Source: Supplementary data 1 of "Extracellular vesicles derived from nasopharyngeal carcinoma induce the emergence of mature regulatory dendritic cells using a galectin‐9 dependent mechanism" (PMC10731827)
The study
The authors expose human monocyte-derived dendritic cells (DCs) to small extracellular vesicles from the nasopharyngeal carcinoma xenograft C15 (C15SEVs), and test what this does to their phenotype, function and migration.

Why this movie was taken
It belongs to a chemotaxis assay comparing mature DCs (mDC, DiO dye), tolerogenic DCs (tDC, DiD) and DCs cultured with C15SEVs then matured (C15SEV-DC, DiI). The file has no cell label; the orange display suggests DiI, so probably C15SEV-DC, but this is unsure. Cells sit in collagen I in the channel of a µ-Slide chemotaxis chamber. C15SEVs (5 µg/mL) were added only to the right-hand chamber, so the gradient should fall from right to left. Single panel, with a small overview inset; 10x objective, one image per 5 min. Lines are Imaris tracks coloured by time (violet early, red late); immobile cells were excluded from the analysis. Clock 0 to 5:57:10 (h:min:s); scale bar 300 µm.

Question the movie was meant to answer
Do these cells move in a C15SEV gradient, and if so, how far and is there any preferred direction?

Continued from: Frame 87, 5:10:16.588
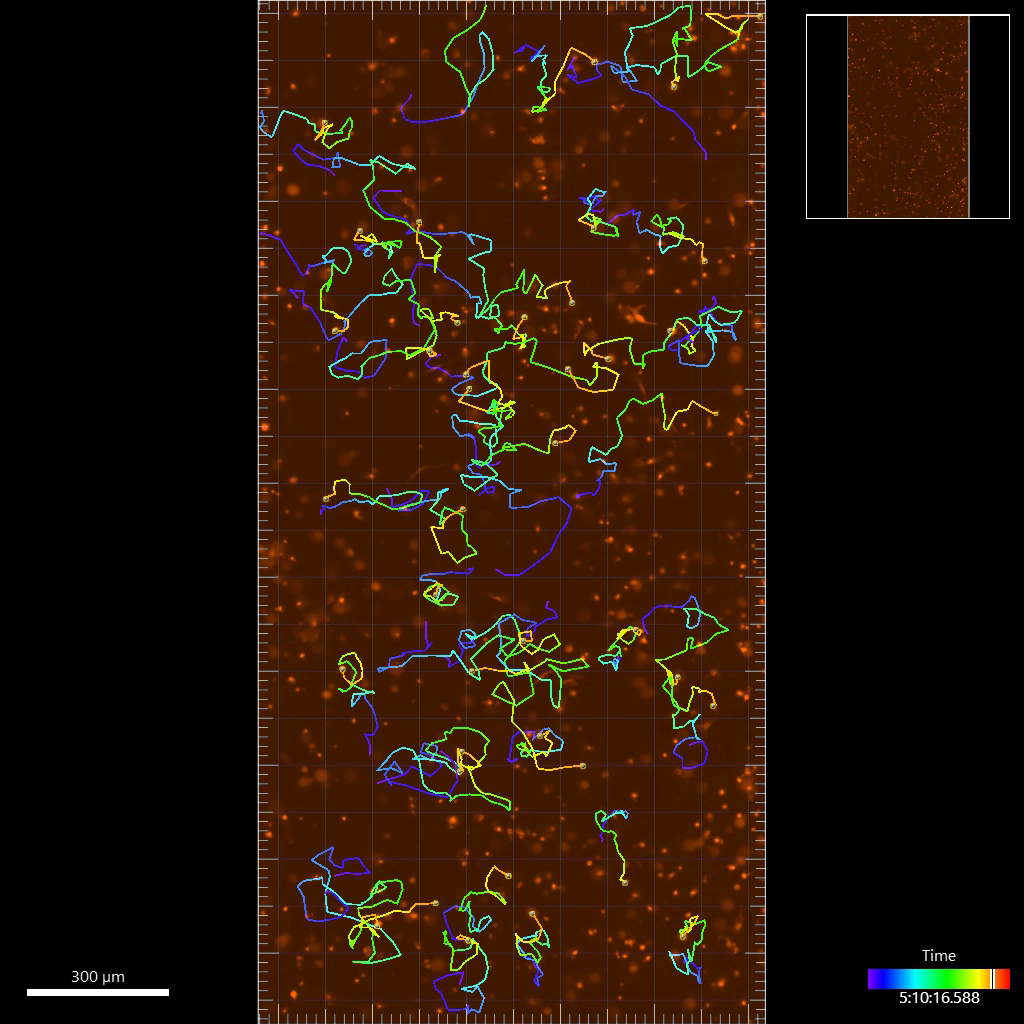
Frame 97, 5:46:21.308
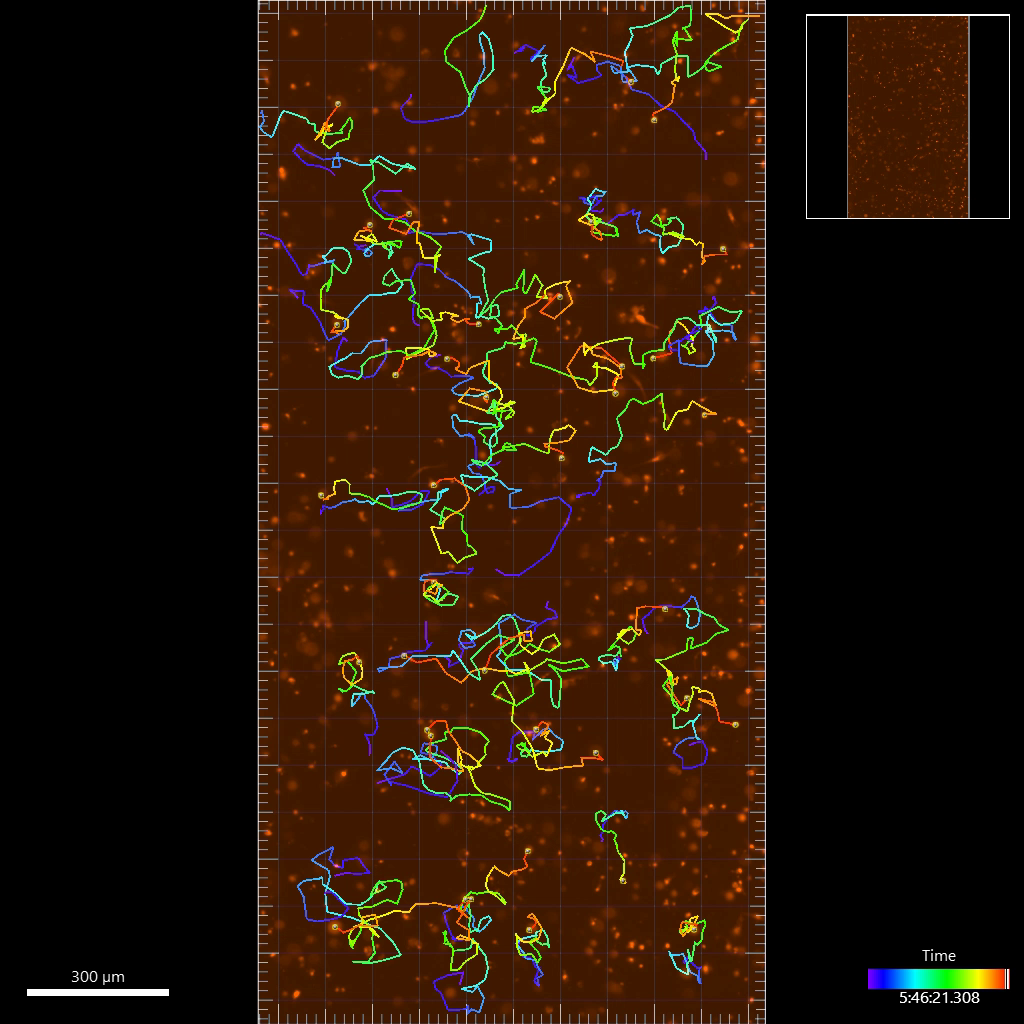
The dendritic cells stay motile to nearly six hours, but protrusion and contraction still yield little common direction. Tracked cells split about evenly, and their mean shift along the gradient is near zero. The longest run points away from the vesicle source: a lower-half mid-channel cell covers about 140 µm in 36 minutes, roughly 4 µm/min, so a late loss of contractile capacity does not explain the lack of drift. A neighbour also withdraws by about 80 µm.

Several lower-half cells nearer the source move 30 to 60 µm toward it, while many farther away retreat. That fits a source-side vesicle cue better than the early far-side bias did, but I picked this group afterwards, and near-source cells in the upper half go both ways.

Another mid-channel cell nearly closes a loop, which again suggests short-lived polarity, and a few cells barely move. Vesicles might raise motility without steering it; showing that would need a vesicle-free control.

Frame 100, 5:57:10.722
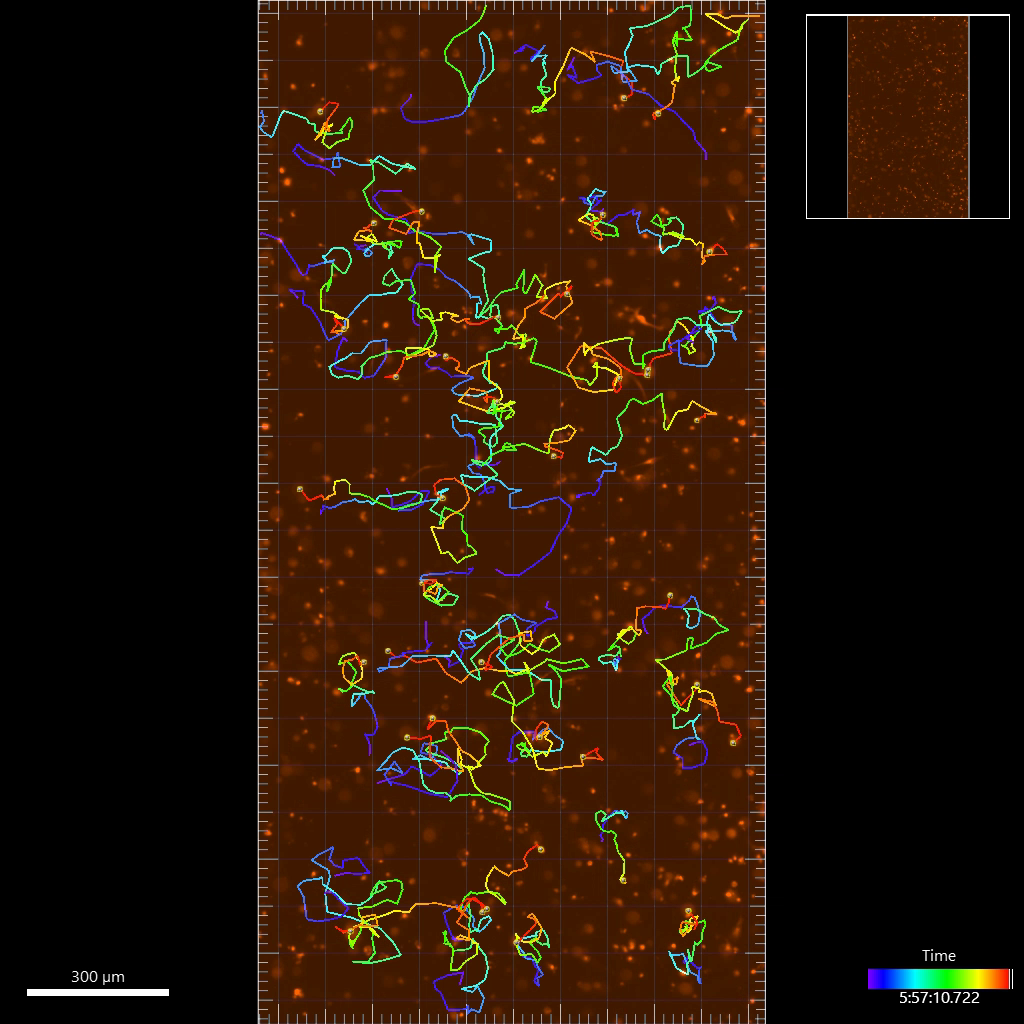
The dendritic cells end the recording still motile but without a common heading: over these last 11 minutes their steps toward and away from the vesicle source cancel. One cell on the source side of the upper half advances about 50 µm, near 5 µm/min, and meets a neighbour that has been coming the other way, while a far-side cell retreats about 45 µm. The lower-half near-source advance I noted last time does not hold. One cell there turns along the channel and another doubles back, as expected if polarity lasts only minutes.

Across six hours, the cells travel hundreds of micrometres along looping paths and end much closer to their starts. Judging each interval separately, I may have undervalued their summed drift: several tens of micrometres toward the source, mostly gained in the first four hours. That could be a weak, early response, or an artefact of tracking cells that began near the far border and could mainly be followed inward. Testing whether vesicles drive either motility or drift needs a vesicle-free or reversed-gradient control.

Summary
Dendritic cells, probably the C15SEV-conditioned and matured ones, crawl through collagen I, most likely by the usual amoeboid cycle of actin-driven protrusion and myosin II contraction, as human DCs do in porous collagen (PMC5936769). By 0:50 most tracked cells were moving, the fastest at nearly 5 µm/min. By 1:41 many had turned, hooked or looped back, so their paths outgrew their displacement, probably because the actin-rich front repeatedly collapsed and re-formed, though collagen pores may also deflect cells. Drift toward the vesicle source rose to a mean shift of about 35 µm in the interval ending at 2:27, fell by 3:18, partly returned by 3:58, then stayed near zero to 5:57. Runs of about 4 µm/min persisted in the last hour, so the motor machinery did not tire; what remained short-lived was polarity. Most tracked cells behaved as intermittent, persistent random walkers, with at most a weak early bias. Neither receptors, the actin cytoskeleton nor the vesicle gradient was visible.

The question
Partly answered. The cells move: the paths at 1:41, 3:58 and 5:57 show that most tracked cells travel several hundred micrometres, typically near 880 µm, but finish much nearer their starts, typically about 180 µm away. One upper-half mid-channel cell ends roughly 300 µm away, toward the source; others almost close loops.

Comparing 0:00 with 5:57, the tracked group shifts roughly 70 µm toward the source, with an uncertainty near 27 µm. It comes mainly from cells starting on the far side, while those starting nearest the source show little net advance. A companion recording, probably of mature DCs, helps: those cells crawl at a similar pace, and its far-side cells advance about as much, but its source-side cells spread away by about 100 µm, leaving little net drift. Inward spreading and selective tracking therefore probably explain most of the far-side advance here. The lack of outward spreading from the source side is the remaining hint of attraction, but it rests on one recording of each kind. In another companion, probably of tolerogenic DCs, cells barely move in four hours, so not every DC preparation in this study was motile; cell state or gel could explain that. Without a vesicle-free or reversed gradient, neither vesicle-driven motility nor chemotaxis is shown.

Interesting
First, individual cells alternate long runs with local shuffling. I am fairly sure of the behaviour, less of its cause: internal polarity switching or collagen structure. Imaging F-actin with labelled collagen, then mildly inhibiting myosin II or Arp2/3, would help separate them.

Second, the cells disperse. In the first two hours they have up to about 1.5 times as many close neighbours as an even scatter would give; the excess fades from about 2:30 and is largely gone in the last hours, while the number of detectable cells does not fall, so focus drift alone does not explain it. Random crawling out of clusters would suffice; weakening of β2-integrin–ICAM contacts, which hold leukocytes together (PMC10886500), is a guess. My confidence is moderate. Confocal stacks with or without LFA-1 blockade would test it.

Third, not every cell is an amoeboid crawler. One branched cell in the source-side upper half keeps its body in place for six hours while a thin process extends up to about 100 µm, shortens and extends again. Other thin fluorescent streaks, especially in the source-side half, are visible by 0:29, and some stay in place for hours; the companion mature-DC recording also contains streaks. They could be anchored, stretched cells, membrane left behind, or dye on collagen fibres. In dense collagen, DCs become elongated, with long protrusions (PMC5936769), so locally dense gel is one possible cause. Higher magnification with F-actin, collagen reflection and a dye-only gel would distinguish these.

